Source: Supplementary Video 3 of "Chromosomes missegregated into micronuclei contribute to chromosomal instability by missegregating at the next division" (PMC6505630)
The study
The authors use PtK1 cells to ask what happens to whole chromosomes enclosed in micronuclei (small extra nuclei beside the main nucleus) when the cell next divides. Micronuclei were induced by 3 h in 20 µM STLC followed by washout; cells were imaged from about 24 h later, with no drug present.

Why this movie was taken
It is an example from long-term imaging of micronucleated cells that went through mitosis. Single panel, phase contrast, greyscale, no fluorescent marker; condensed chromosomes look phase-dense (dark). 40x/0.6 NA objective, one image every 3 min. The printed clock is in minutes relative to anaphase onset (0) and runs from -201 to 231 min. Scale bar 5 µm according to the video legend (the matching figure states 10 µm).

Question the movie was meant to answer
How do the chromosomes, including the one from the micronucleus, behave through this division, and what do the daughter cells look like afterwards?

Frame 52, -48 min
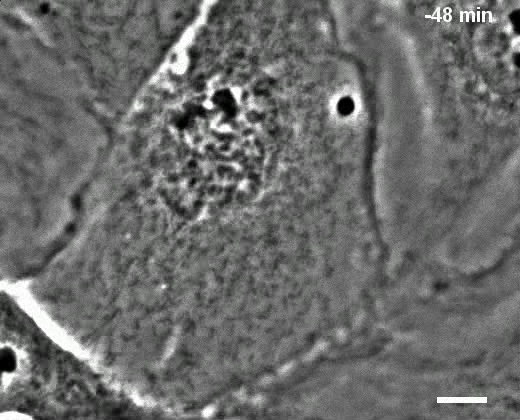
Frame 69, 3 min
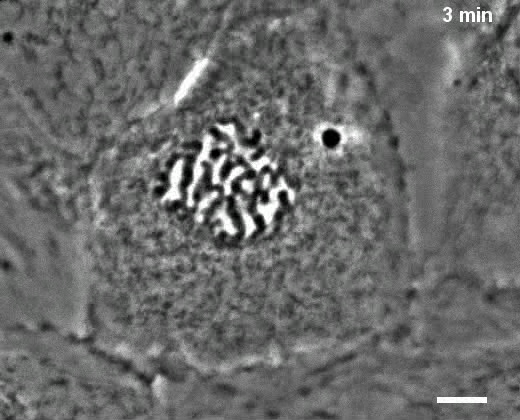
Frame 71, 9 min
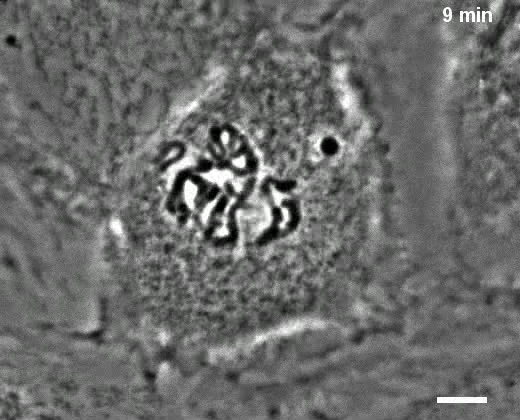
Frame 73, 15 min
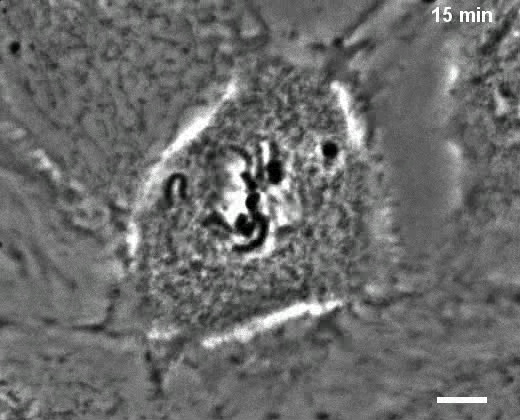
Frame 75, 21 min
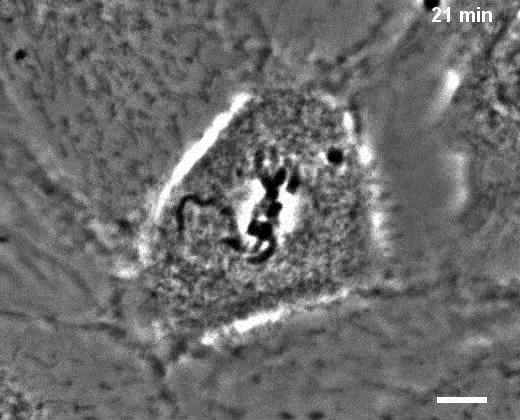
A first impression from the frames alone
The nucleus turns by about a quarter turn late in prophase, which could carry the micronucleus to where the stray chromosome later appears. The line joining the two nucleoli keeps nearly the same direction from -201 to about -42 min. It then swings steadily through very roughly 80-90° by -6 min (intermediate at -30 and -18 min). Both nucleoli orbit the nuclear centre in the same sense, which suggests whole-nucleus rotation rather than one nucleolus drifting. The notes missed this. The micronucleus was last seen at the lower flank of the nucleus, but the hairpin chromosome emerges at the upper flank on the same side. A rotation of this sense and size would carry an attached micronucleus between those two places, and would also explain why it became untraceable around -24 min. This strengthens the weakest link in the movie, the identity of the stray. Dynein-driven nuclear rotation is known in other cells; its role here is inference. One caveat is that the micronucleus appears to turn less than the nucleoli by -30 min, so it may not be rigidly attached.

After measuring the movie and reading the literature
Nucleus turns before division; micronucleus at first lags
Just before this rat-kangaroo kidney (PtK1) cell divides, its main nucleus turns about a quarter turn inside the cell while its micronucleus, as long as it can be seen, moves only about a third as far, so the turn may, but need not, explain where the stray chromosome later appears.

The test that would decide the interpretation, following the micronucleus through the whole turn, could not be done: it is lost after -27 min. What could be measured before that spoke against rigid attachment.

The observation itself holds, in one cell. The line through the two nucleoli stayed within about 22 degrees for over two and a half hours, then swung about 90 degrees clockwise between -42 and -9 min. Chromatin with both nucleoli masked turned with it, within 6 degrees from f53 to f66, though the two differed by up to 11 degrees before the turn began; known synthetic turns were recovered. A dark body in or on the cell shifted only 9 degrees in the same sense, and the cell's upper-left edge showed no steady turn. So the nucleus turned inside the cell. Out-of-plane motion and cause are untested.

A micronucleus fixed to the nucleus would have ended at 137 degrees about the nuclear centre; the hairpin stands at about 140, and a faint grey rod is already there at 3-6 min. But the match was noticed after the fact, registration from f64 to f68 is rough, and the visible ring turned 11 degrees against 36 for the nucleus. Slip followed by later movement of the chromosome fits almost as well.

Five other movies were opened and three could be tested. In Video 2 the nucleolar triad of the micronucleated cell turned about 69 degrees by frame 63, while the micronucleus stayed below it, about 37 px from the rigid prediction; yet its own texture turned 21 degrees the same way, and only the triad, in a two-lobed nucleus, was tracked. The cell without a micronucleus there showed no net turn. In Video 8 nucleus and micronucleus turned together by about 48 degrees, but mostly well before division, and a neighbouring nucleus patch turned as much. Video 4 showed no net turn. So the micronucleus followed in one of three turning cells and lagged in two.

The source text searched by keyword does not mention the turn, but Figure 3A points to the micronucleus at the lower flank at -81 min and the upper flank at 0, with the hairpin there at 9: the authors already assign its origin. I did not open the supplementary PDF. The nearest paper opened, PMC10791920, says rounding allows nuclear rotation in prophase, citing a paper I could not open. What is left as possibly new is partial following of the turning nucleus by a micronucleus, a lead from three cells without a marker. A photoactivated micronucleus with an envelope label through the last 45 min of prophase would settle it.

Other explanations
(1) Micronucleus slipped, and its chromosome was moved to the upper flank by microtubules or cell rounding around envelope breakdown: about 35%. For: lag here, lag in Video 2. Against: the faint rod at the upper flank by 3-6 min. (2) The stray is a main-nucleus chromosome and the micronuclear one mingled with the rest: about 25%. For: no track from f60 to f68, no marker. Against: the hairpin looks greyer than its neighbours (focus could do this); Figure 4 caption says micronuclear chromosomes account for the segregation errors. (3) Only nucleoli drift: rejected, masked chromatin turns too. (4) Field or cell rotation: rejected for the bulk of the turn by dark body and cell edge. (5) Out-of-plane roll: a small part possible; constant nucleolar separation and in-plane NCC argue against it as the main cause. (6) The dark striped patch at the left edge at f62-f65 is the micronucleus catching up: cannot tell; its angle goes back and forth by hand reading and it may be nuclear chromatin.

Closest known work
Nearest opened: PMC10791920 (opened by keyword), RPE-1 prophase; says cell rounding allows nuclear rotation during prophase, citing Nunes et al 2020. Same: prophase nuclear rotation. Differs: no micronucleus, other cell line. PMC7521851 (Nunes et al 2020): not in the open collection, not read. PMC6505630 (source, opened): same cell, arrows only. PMC2850381 (opened, word 'rotat'): no nuclear rotation in the hits. PMC6679434 (opened by keyword): kinetochore-positive micronuclei in HeLa mitosis; no rotation in the passages. Not opened: PMC9894866, whose abstract mentions micronuclear chromatin tethering and could bear on attachment. Left as possibly new: the partial following of a turning prophase nucleus by its micronucleus.

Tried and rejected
Nucleolar tracking after f66. Micronucleus tracking f60-f68 (ring lost, candidate patches inconsistent). Outside patch as control (NCC 0.47). Bright-edge segmentation is crude. Videos 6 and 7 start in late prophase with too few frames. Video 4 chain noisy: +19 deg at f14, +4 at f18, NCC down to 0.60. Against Video 8 as a specific repeat: a neighbouring nucleus's patch also reached -48 deg and only about 8 deg fell in the last 40 min tracked. Against Video 2 as a clean slip: only the nucleolar triad patch was tracked, nucleoli were not masked, the nucleus is two-lobed, and the micronucleus's own texture turned +21 deg in the same sense.

